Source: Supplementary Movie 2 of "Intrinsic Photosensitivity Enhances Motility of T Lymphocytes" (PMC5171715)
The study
The authors expose cultured human and mouse T cells to visible and UV light, and test whether and how the cells respond, using calcium imaging, signalling assays and migration assays.

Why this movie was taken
It follows a single cell, from the paper's first experiments on Jurkat cells (a human T-cell line; the movie legend itself does not name the cell type). Cells were loaded with the calcium dye Fluo-4 (brighter when calcium rises), kept in the dark and loosely attached to a glass coverslip. A 488 nm laser (2.7 mW per square cm) on a confocal microscope both excites the dye and is the blue-light stimulus, so the cell is illuminated during imaging. One panel, shown in false colour on black; no colour key is visible, but blue is presumably low signal and yellow to red high. Playback is 20x real speed; the frame interval is not stated, and about half of the 600 frames are duplicates. No clock or scale bar is visible.

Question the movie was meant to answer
Do the calcium signal and the shape or movement of a single cell change during blue-light exposure, and if so how and when?

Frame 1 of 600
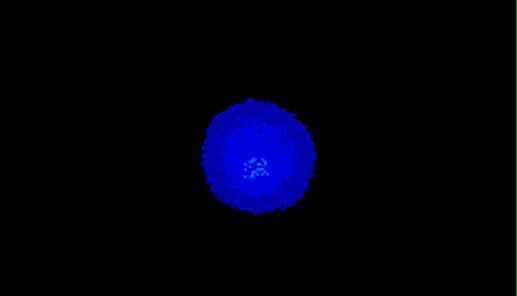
This is a single T cell, probably a Jurkat, at rest with low cytosolic calcium. In resting T cells generally, pumps in the plasma membrane and ER hold free calcium near 100 nM, while the ER and the medium hold far more. When the T-cell receptor is engaged, the kinases Lck and ZAP-70 activate PLCγ1, the IP3 it makes opens ER channels, and STIM1 senses the emptying store and opens Orai1 channels, so calcium enters from outside. That rise drives NFAT signalling and also acts on actomyosin, and so on shape, adhesion and crawling.

Here no antigen is described; the 488 nm beam that reads Fluo-4 is itself the stimulus. The experiment asks whether light alone can engage this machinery, perhaps through light-absorbing flavins that generate hydrogen peroxide, though calcium imaging by itself cannot identify the photoreceptor.

The cell has not visibly responded yet: Fluo-4 is uniformly low, and the outline is nearly circular, with no leading lamella or trailing uropod, as expected of an unpolarised, loosely attached lymphocyte. The slightly higher signal toward the centre, with a small off-centre patch, probably reflects greater cell thickness or dye held in the nucleus or organelles rather than a local calcium release. This is the baseline for later changes.

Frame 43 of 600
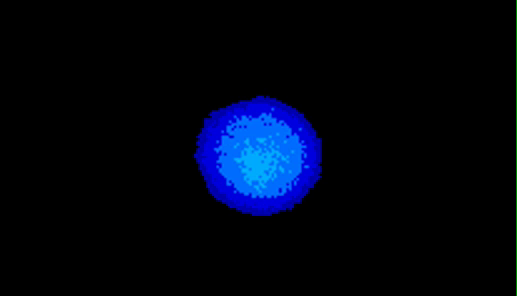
The T cell has begun a cell-wide calcium rise after a quiet lag under the laser. Fluo-4 stays at baseline to about frame 37, lifts slightly from about frame 39 and then climbs with every frame, the largest single step coming between frames 42 and 43. So cytosolic calcium ramps up over a few frames after a flat baseline, without the slow drift that dye loading or bleaching would give. A lag followed by a quickening climb suits a signal that builds to a threshold, perhaps light-generated peroxide driving PLCγ1 and IP3 until ER channels open and calcium recruits more of them. In other cells blue light does raise peroxide, though at a much higher intensity than used here (PMC8718804). Orai1 or peroxide-gated TRPM2 entry may contribute, but the movie cannot separate release from influx, and a spontaneous Jurkat calcium transient remains possible.

From the first frames of the rise the margin, the middle and all sides of the cell gain together, so there is no local starting point; the signal stays highest centrally, which supports the earlier reading of thickness or dye distribution. The cell had widened slightly just before the rise, perhaps by early spreading; the further enlargement now may be partly dim margins becoming detectable. It remains rounded, without a clear leading edge or directed crawling.

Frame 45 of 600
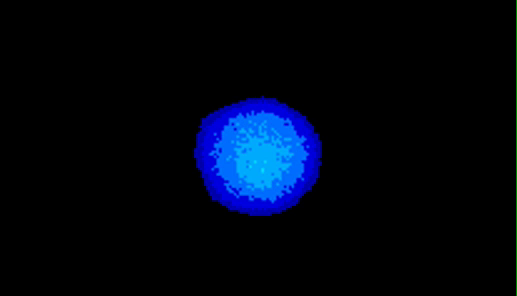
The T cell's calcium is still climbing: the intermediate Fluo-4 zone widens with each frame, and the first few still higher points appear near the centre. Calcium is therefore still entering the cytosol, from the ER, through Orai1 or both, faster than SERCA pumps, plasma-membrane pumps and mitochondria remove it. The increments are smaller than the earlier jump, and the palette is still in its low range, so this is the ongoing rise and not yet a peak.

The gain is strongest centrally and weakens toward the margin, with no front crossing the cell. A roughly uniform calcium rise, read through a cell thickest in the middle, would give this pattern; the scattered brightest points are probably noise at a display step, not local calcium puffs.

The footprint is essentially unchanged while Fluo-4 rises, so rounding up or contraction is unlikely to explain the signal. Any actomyosin response has yet to alter shape or position visibly.

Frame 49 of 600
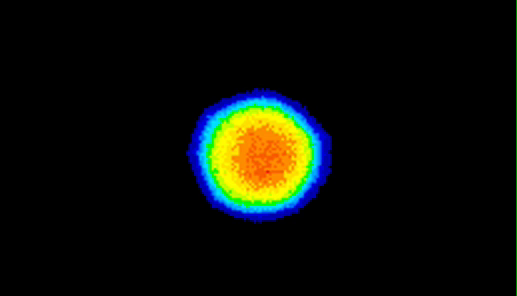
The T cell's calcium rise has switched from a slow climb to a steep, accelerating upstroke. Fluo-4 gains little from frame 45 to 46, then jumps in each of the next three frames, the last jump being the largest, until the centre nears the top of the scale. This acceleration suggests positive feedback: probably calcium and IP3 together open more ER IP3 receptors, and calcium may also boost PLCγ1. Orai1 entry, usually delayed until stores have emptied, could be adding to it. Clearance is being outpaced, and no plateau is visible yet.

The whole cell brightens together in concentric zones, with no sweeping front or lasting hot spot, so the earlier scattered points were indeed probably noise. Calcium either rises cell-wide or spreads faster than the frames resolve.

The outline widens slightly on all sides, probably because brighter dye makes the thin or blurred margin detectable, although slight spreading is possible. The cell has not polarised or moved away.

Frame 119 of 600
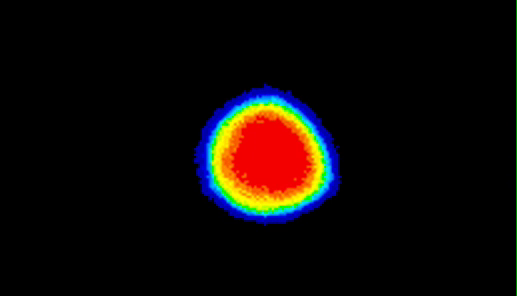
The T cell has stopped climbing and now holds its calcium high but unsteady, while its shape starts to lose symmetry. Fluo-4 saturates the centre by about frame 51 and stays far above rest through frame 119, so calcium supply and removal are roughly balanced on average. Sustained elevation in T cells usually needs Orai1 entry, which is probably contributing here. The whole-cell signal dips three times, near frames 58, 70 and 108, and recovers within several frames each time, with the dips spreading further apart. This could be oscillating ER release and SERCA reuptake slowing as stores empty, but focus or laser fluctuation could look the same, and saturation hides the true peaks.

From about frame 88 the round outline becomes a blunt triangle: one side bulges into a corner while the opposite margin draws in, shifting the cell body slightly. The asymmetry grows steadily through the dip near frame 108, so it is not just brightness. Calcium-dependent actomyosin remodelling probably drives this early polarisation, since the shape change follows the calcium rise, though passive shifting of a loosely attached cell may contribute. Sustained crawling is not yet evident.

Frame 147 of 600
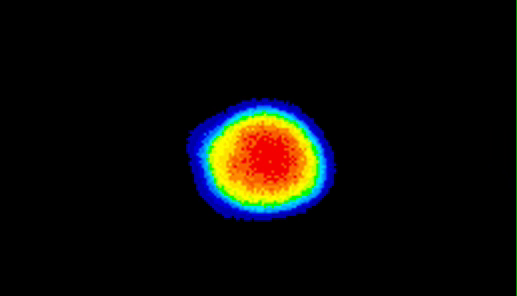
The T cell's calcium is starting to fall from its plateau while the cell pushes out a new, thin protrusion. Fluo-4 holds near the top of the scale through about frame 128, then the saturated core shrinks steadily and breaks up by frame 147, though it stays far above rest. Removal by SERCA and plasma-membrane pumps now probably exceeds supply, perhaps because calcium feeds back to inactivate Orai1 or IP3 receptors. The fall is slower and longer than the three earlier dips and has not yet reversed, so it looks like a different, more gradual change; bleaching or a focus change could contribute.

The corner seen at frame 119 softens, so it was not a stable leading edge. From about frame 133 the margin roughly opposite it advances into a blunt bulge, while the other sides draw in slightly. The bulge grows as the dye dims, so it is real movement, probably actin-driven. Its low signal more likely reflects thinness than low local calcium. The cell body has shifted only slightly, so this is protrusion, not yet established crawling.

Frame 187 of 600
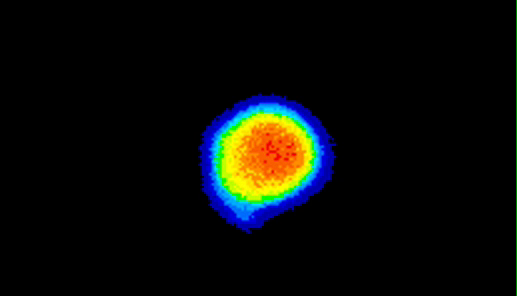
The T cell withdraws one protrusion and extends another, so it is still exploring without settling on a single front. The bulge seen at frame 147 shrinks until the cell is nearly round at about frames 167 to 174. A new projection then appears by frame 180, part-way around the margin, and is sharper by frame 187. Intermediate Fluo-4 signal now reaches into it, so cytoplasm has probably followed the advancing edge. Its tapered shape suits actin-driven protrusion better than a rounded, pressure-driven bleb, though an adhesion point holding the membrane as the adjacent side draws in could look similar. The cell body barely shifts, so this is not yet crawling.

Calcium keeps falling until about frames 167 to 174, then levels off with a slight central recovery, staying well above rest. Supply, probably including Orai1 entry, again roughly matches removal. This argues against a simple return to baseline or bleaching alone, although a small focus change could produce the slight recovery. The second protrusion forms without a new large calcium spike, so sustained elevation may be sufficient.

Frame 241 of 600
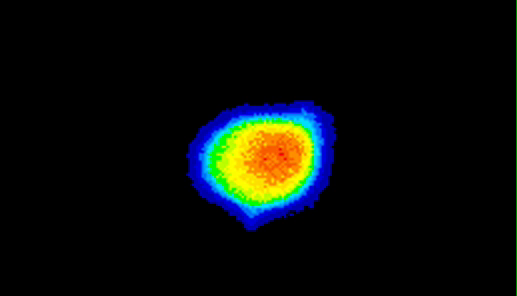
The T cell drives the second projection further out, then takes it back and starts pushing elsewhere, so its polarity remains unstable. The tapered projection lengthens until about frame 214, its base filling with dye-bearing cytoplasm. Its tip then blunts and, after about frame 222, retreats to a short point by frame 241. Because the tip travels outward while the cell body stays put, active extension, probably actin-driven, now looks likelier than an adhesion point left behind by a retreating margin. Retraction probably reflects weak adhesion and actomyosin pulling.

As it shortens, the neighbouring margin advances into a broad bulge and a smaller corner forms on the other side of the cell, opposite the bulge, while the edge between these two new outgrowths flattens. Competing fronts would explain this redistribution without net crawling.

Calcium sags modestly from about frame 205 to 225, then partly recovers, still far above rest, so supply and removal remain nearly balanced. The recovery overlaps the retraction, so it could be reinforcing contraction, but cytoplasm returning to a thicker centre, or a focus change, could also produce it. The projection grew while calcium was falling and the shift of front occurs without a large new spike, so calcium seems more likely to permit movement than to set its direction.

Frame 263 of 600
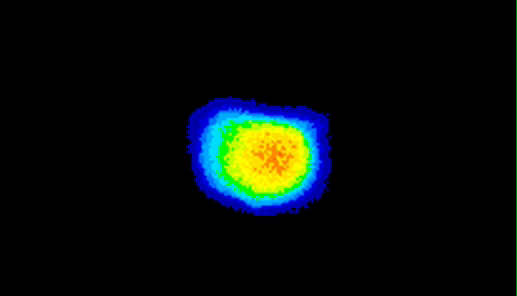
The T cell finishes withdrawing its second projection and shifts its active edge around the margin, still without crawling. The pointed tip left at frame 241 shortens to a nub by about frame 252 and is nearly smooth by frame 263. Meanwhile the broad bulge beside it moves its outermost part away from the old tip, forming a blunt lobe by frames 259 to 263, while the small opposite corner persists but does not grow. The edge between lobe and corner now slopes inward. One actin-rich front probably gains as actomyosin pulls in the others, although passive relaxation of a weakly held tip could also help.

Calcium drifts down: the brightest central zone shrinks steadily, but Fluo-4 stays far above rest. Removal slightly exceeds supply, much as in the earlier sag, though bleaching or focus could contribute. Signal weakens most on the lobe side, probably because cytoplasm is spreading thinner there, not because calcium is locally low. The lobe advances as calcium falls, so this protrusion needs no new calcium spike.

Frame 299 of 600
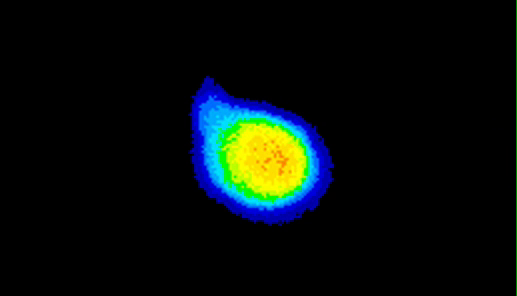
The T cell gathers its competing outgrowths into one tapered protrusion, giving it its clearest single axis so far. The blunt lobe of frame 263 advances and narrows into a corner by about frame 281. Its outer flank then draws in while the tip, no longer gaining much ground, swings round and sharpens to a thin point by frame 299. The small competing corner smooths away by about frames 287 to 293, and the margin opposite the protrusion bulges outward slightly.

The tip moves outward, so actin-driven extension probably starts the process, with actomyosin pulling in the flanks. The late narrowing could instead mark the start of retraction, or an adhesion holding the tip. Because the bright core stays almost where it was while the tip reaches out, the cell is not following this protrusion, so it is not clearly a leading edge, and there is no crawling yet.

Calcium dips modestly by about frame 271, stays slightly lower through frame 293 and partly recovers by frame 299, always far above rest. The protrusion does most of its extending as calcium falls to this low, again without needing a fresh spike. A focus change could explain the small recovery.

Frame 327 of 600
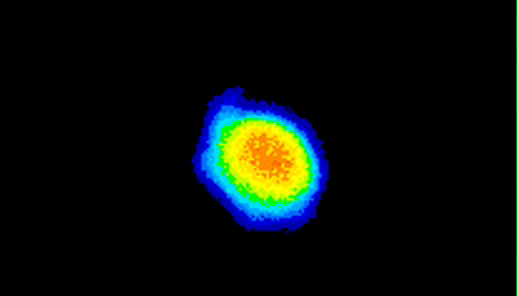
The T cell takes its third protrusion back in, so even its clearest axis proves temporary. The thin point of frame 299 starts to shorten at about frame 301, slides along the margin and ends as a low, blunt nub by frame 327. This supports the earlier suggestion that the late narrowing marked the start of retraction. Dye-bearing cytoplasm drains from its base, probably as actomyosin pulls in a weakly attached tip. Meanwhile a small corner forms on the adjacent flank from about frame 308, the edge beyond it flattens, and the margin roughly opposite the nub bulges slightly outward. The cell body stays nearly in place, so this is again remodelling without crawling.

Calcium makes a modest recovery: the rise already under way at frame 299 continues slowly, steps up between about frames 316 and 322, then holds or slips slightly by frame 327. Orai1 entry or renewed ER release may briefly outpace removal. Because cytoplasm is returning to the cell body, greater central thickness could explain part of the gain. The slow rise was under way when retraction began, so calcium-boosted contraction could have helped start it; the sharper step comes when most of the shortening is done and could only reinforce it.

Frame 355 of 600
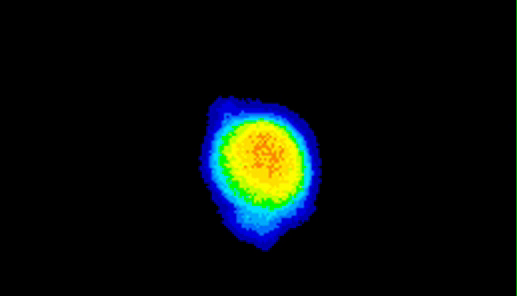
The T cell builds a fourth protrusion, this time from one end of the slight bulge seen opposite the old nub at frame 327. From about frame 336 the end nearer the small flank corner sharpens and moves steadily outward into a tapered projection, while the bulge's other end stands out briefly as a second corner and then sinks back by frame 355. Intermediate Fluo-4 signal fills the projection's base, so cytoplasm probably follows an actin-driven advance. The old nub briefly persists as a thin point, then flattens into a low corner by frame 355. The small flank corner smooths away and both sides draw in, leaving the cell narrower. Actomyosin tension along the sides may be helping to push cytoplasm into the new projection. The bright core stays in place, so the axis has switched ends without crawling.

Calcium rises slightly to about frames 336 to 341, then eases as the brightest zone breaks up, still far above rest. The projection starts near this small peak but keeps growing as calcium falls, which again favours a permissive role. Thinning of the centre as the cell narrows, or a focus change, could contribute to the dimming.

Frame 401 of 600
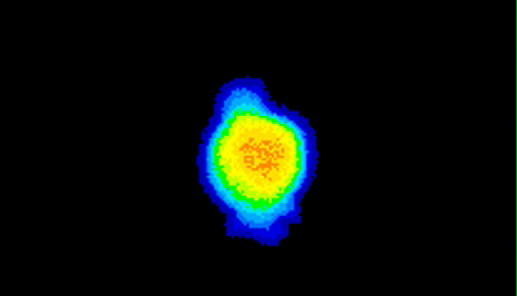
The T cell now has two opposed outgrowths, so it has elongated without choosing a front. The fourth protrusion extends until about frames 370 to 378, narrowing at its base as the flanks draw in. Its tip then broadens into a ragged, two-cornered foot and shortens slowly, perhaps because weak adhesions hold it while actomyosin pulls it back. The low corner at the other end smooths away by frame 370. From about frame 378 that end advances steadily into a rounded lobe filled with dye-bearing cytoplasm. Actin could drive this, but the blunt, necked shape also fits cytoplasm squeezed outward by cortical contraction. The cell body stays nearly in place.

Calcium falls to a low near frame 374 and stays low to about frame 384, then climbs sharply across the whole cell by about frame 390 and holds, probably through renewed Orai1 entry or ER release; refocusing is possible. The lobe starts while calcium is still low and grows through the recovery, so rising calcium may reinforce it but probably did not trigger it.

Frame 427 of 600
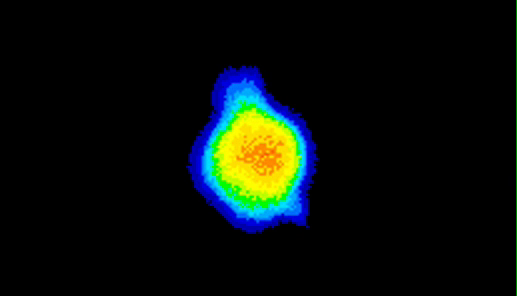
The T cell resolves its two-ended shape partly in favour of the lobe, which keeps advancing while the opposite foot withdraws. The lobe moves outward throughout, though more slowly toward frame 427, and signal-rich cytoplasm extends further into its base. The foot loses one corner by about frame 410, and its middle then retreats steadily. Its other corner sharpens into a small spike, perhaps a remaining adhesion holding membrane as actomyosin pulls in the rest, although local actin extension is possible. The bright core stays in place, so this resembles a front and a rear without yet being crawling. From about frame 418 one flank also bulges, so a new competing outgrowth may be starting.

Calcium makes a brief, modest rise, peaking around frames 414 to 418 and returning near its earlier plateau by frame 427, probably a small pulse of ER release or Orai1 entry, or a focus change. It could reinforce contraction of the foot, but the lobe was already advancing and continues as calcium falls.

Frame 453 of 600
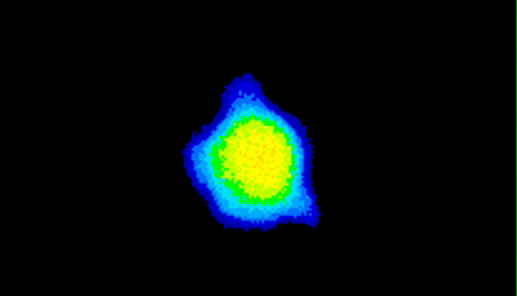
The T cell abandons the lobe that had looked like a front and redistributes protrusion to two other sites, so the front-and-rear arrangement at frame 427 was temporary. The lobe stalls by about frame 431, narrows and loses signal-rich cytoplasm, then its tip retreats by frame 453, probably as actomyosin pulls in a poorly anchored end. Meanwhile the flank bulge advances into a blunt corner filled with dye-bearing cytoplasm. The spike left from the foot also moves outward and its base fills, mostly after about frame 437. That makes renewed actin-driven extension likelier there than my earlier suggestion of a leftover adhesion. The core barely shifts, so the cell is three-cornered but still not crawling.

Calcium falls to about frame 438, rebounds modestly to about frame 444, then falls again, staying well above rest. Removal probably outpaces Orai1 entry and ER release overall, with a brief pulse of supply between, although thinning of the centre as cytoplasm spreads, focus or bleaching could contribute. The flank corner advances through both the first fall and the rebound, while much of the spike's advance coincides with the rebound, so this interval does not show whether calcium helps or merely permits protrusion.

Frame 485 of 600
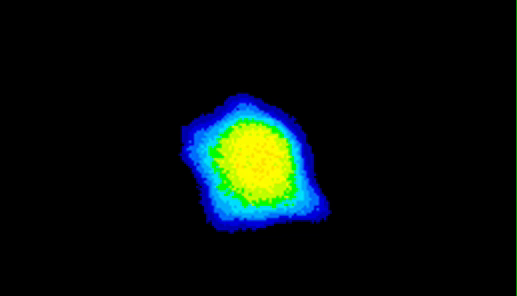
The T cell finishes pulling in the lobe it abandoned and keeps pushing at several other margins, so protrusive activity remains divided. The lobe shortens steadily to a low, blunt bump by frame 485, probably as actomyosin contraction returns its contents to the cell body. The corner that grew from the old foot keeps lengthening, and signal-rich cytoplasm fills its base, which further supports active extension there. The flank corner advances little but broadens into a squared end. A new blunt corner emerges between these two sites, with the edge beside the flank corner bowing inward. Several actin-driven fronts probably still compete, and the core stays in place, so there is no crawling.

Calcium dips by frame 458, recovers modestly across the centre to about frames 474 to 480, then eases, always far above rest. A small pulse of ER release or Orai1 entry could explain this, as could focus or thickening from returning cytoplasm. Lobe retraction precedes the recovery, so this pulse did not start it.

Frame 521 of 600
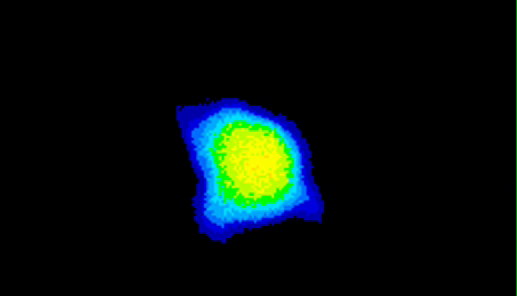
The T cell shifts its protrusive effort again, thinning one flank into a pointed sheet while the old-foot corner starts to give way. The squared flank end loses its outer shoulder, and its shoulder nearer the old lobe sharpens and extends into a faint, tapered flap by frame 521. The flap grows while Fluo-4 falls, so it is real extension, and its weak signal suits a thin, actin-driven sheet with little cytoplasm. The newer blunt corner also advances and fills. The foot corner peaks around frame 497, then loses cytoplasm and shortens by frame 521, probably pulled in by actomyosin. The lobe remnant flattens and the core stays put, so there is still no crawling.

Calcium climbs across the centre to about frame 497, making the easing at frame 485 only a pause, then drops by frame 509 and ends lower, still far above rest. Another pulse of ER release or Orai1 entry could explain this, though focus may contribute. The foot retracts after the peak, so calcium-boosted contraction is possible but unproven.

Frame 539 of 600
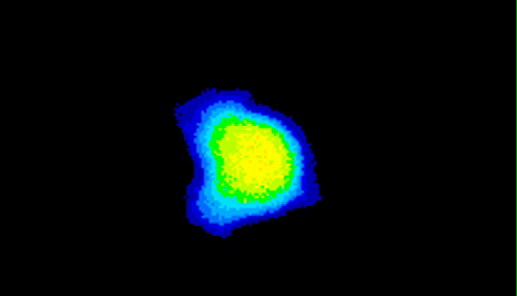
The T cell converts its pointed flap into a broader, rounded sheet while continuing to withdraw the old-foot corner. The flap's original tip stops gaining ground, but its margin toward the old lobe advances steadily through frame 539. Dye-bearing cytoplasm moves in behind this margin, which suits actin polymerising along a wider front better than one stretched, adherent point. The newer blunt corner widens toward the flap without lengthening, and the edge between them stays drawn in. The bright core shifts only slightly toward the sheet, too little to call crawling.

Calcium makes a brief cell-wide pulse, rising to about frame 533 and falling near its starting level by frame 539. ER release or Orai1 entry probably supplies it, although focus could contribute. The sheet advances during both rise and fall, again favouring a permissive role. The foot shortens mainly after the peak, as it did after frame 497; that repeat makes calcium-boosted actomyosin contraction somewhat more plausible, but two coincidences do not establish cause.

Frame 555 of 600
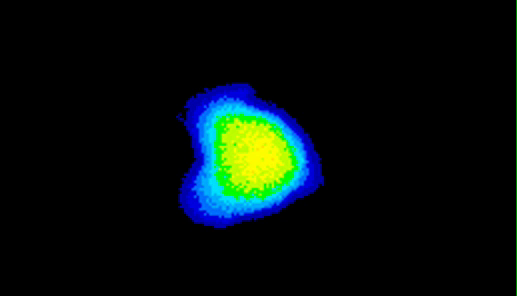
The T cell now pushes mainly at the newer blunt corner, while the sheet advances only a little. The corner swells outward into a rounded lobe, mostly after frame 547, and its outer edge swings toward the sheet as its side facing the foot draws in. The sheet loses its old pointed tip but gains slightly toward the old lobe, and the margin between the two outgrowths narrows into a sharper notch. Actin-driven advance on both sides, with actomyosin restraining the margin between them, would explain this, although the notch could simply be left behind. The core barely shifts, so there is still no crawling.

The old-foot corner slows its shortening, while its tip slides around the margin. Calcium makes only a very small bump near frames 542 to 544, falls by frame 550 and then fluctuates slightly, always far above rest. The bump is only about a quarter of the size of the pulse near frame 533 and hardly larger than these fluctuations, so the foot's slowing neither supports nor weakens the link I suggested between calcium pulses and foot contraction.

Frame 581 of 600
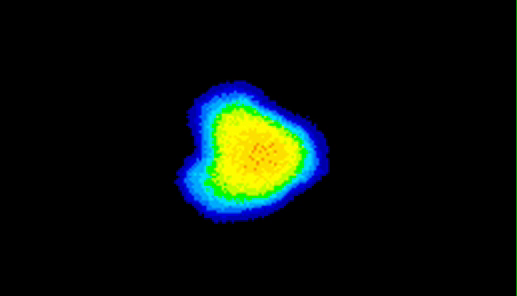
The T cell lifts its calcium to a higher level, while its three outgrowths rotate and reshape rather than resolve into one front. Fluo-4 dips slightly near frame 558, climbs across the cell by frame 568 and then edges up a little further through frame 581, so this rise lasts longer than the brief pulse around frame 533. Renewed Orai1 entry or ER release probably exceeds removal at first and nearly matches it by the end. Some central thickening or refocusing could contribute.

The newer lobe narrows to a point that swings toward the sheet as its side facing the foot draws in, probably through local actin extension plus actomyosin pulling. The sheet loses its last pointed remnant and becomes rounder, with dye-bearing cytoplasm filling its base. The foot broadens, and its tip slides further round toward the old lobe's side, advancing slightly. Since it does so while calcium is raised, this counts against the pulse-and-contraction link I suggested earlier. The core stays in place, so there is still no crawling.

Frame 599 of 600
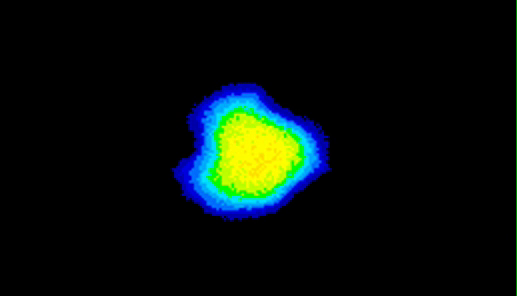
The T cell ends the movie with its calcium falling again, still far above rest. Fluo-4 climbs a little further to about frame 587, then drops across the whole cell to below its frame 581 level, so the rise that began near frame 560 was a slow pulse. ER release or Orai1 entry probably rose for a time before removal overtook it. The outline shrinks slightly as the centre dims, so spreading does not explain the fall, though focus could contribute.

The three outgrowths persist. The newer lobe's tip keeps swinging toward the sheet but gains no more ground, while its foot-facing side draws in, probably as actomyosin pulls behind a front that only shifts sideways. The sheet's outer margin draws in slightly, the foot gains a small point on its side facing the newer lobe, and the margin between sheet and foot hollows slightly.

Over the movie, then, calcium rose after a lag and shape became unstable, without directed crawling. With no unlit control here, the movie alone cannot prove that light caused either change.

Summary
In T cells generally, calcium released from ER stores and entering through Orai1 raises cytosolic calcium, pumps remove it, and calcium influences actomyosin and adhesion. This movie reports calcium and outline, not those molecules. The cell stayed round with low Fluo-4 through about frame 37. Calcium then ramped up cell-wide from about frame 39, accelerated through frames 46–49 and saturated the display in the cell centre by about frame 51. It stayed high with three dips, near frames 58, 70 and 108, until about frame 128, then declined unevenly with modest fluctuations, ending well above rest at frame 599. A sustained supply, probably including Orai1 entry, must have roughly balanced removal.

Roundness was lost from about frame 88. Protrusions then extended and withdrew in turn: a bulge at frame 147, tapered projections around frames 187–214, 299 and 355–378, a lobe peaking near 431, and three outgrowths at the end. Actin extension and actomyosin retraction probably drove these, but the cell's centre never moved more than about one-seventh of its starting diameter. Real times cannot be given, because the frame interval is not stated.

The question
Yes, both change during exposure, so the movie answers the descriptive question clearly for calcium and shape, within one cell. Calcium rises after a lag (from about frame 39, to saturation near frame 51) and remains elevated to frame 599. Shape changes later, from about frame 88, and becomes repeated protrusion and retraction, as frames 147, 327, 485 and 599 show. Movement is answered only partly: margins move, but the cell does not crawl over this period, and loose attachment may limit it.

This movie alone does not establish that light is the cause, or that calcium drives the shape change. Imaging and stimulation use the same beam, and there is no unlit control, calcium block or replicate cell. The paper's other movies help in part. In Movie 1 (a field of Jurkat cells under blue light) most of the cells that end bright switch on after a delay, at staggered times, so the delayed rise is not peculiar to this cell, though a few light up early. In Movie 3 one round cell keeps a smooth outline through the control period and extends a thin process and then a broad lamella after blue light, but another already has a rough, spiky margin before the light, and no cell is followed unlit for the whole time.

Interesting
1. The lag followed by an accelerating upstroke (frames 37–51) suggests a threshold, perhaps accumulating peroxide followed by regenerative ER release. The pattern is clear; the mechanism is a guess. In other cells blue light raises peroxide, though shown at a far higher intensity (PMC8718804). Vary light dose using a red-excited calcium dye, and add catalase or a PLC inhibitor.

2. Calcium fluctuates on its elevated level: early peaks near frames 52, 62, 84 and 123 come at lengthening intervals, and later ones fall near 416, 497, 533 and 587. This could be alternating ER release and Orai1 entry against removal, slowing as stores run down. Confidence is moderate, because focus or laser drift could mimic it and saturation clips the early peaks. Use a ratiometric indicator, with Orai1 blockade or calcium-free medium.

3. Protrusion sites keep switching, and several advance as calcium falls (frames 133–147, 187–214, 263–281, 341–355). Calcium may permit remodelling without choosing a front. Weak adhesion may prevent crawling, but so may the raised calcium itself: in other T cells, Orai1-dependent calcium signals coincide with pauses in migration (PMC5747518). The switching is clear; the permissive role is tentative. Image F-actin and myosin while clamping calcium, and compare ICAM-1-coated with plain glass, including unlit controls.

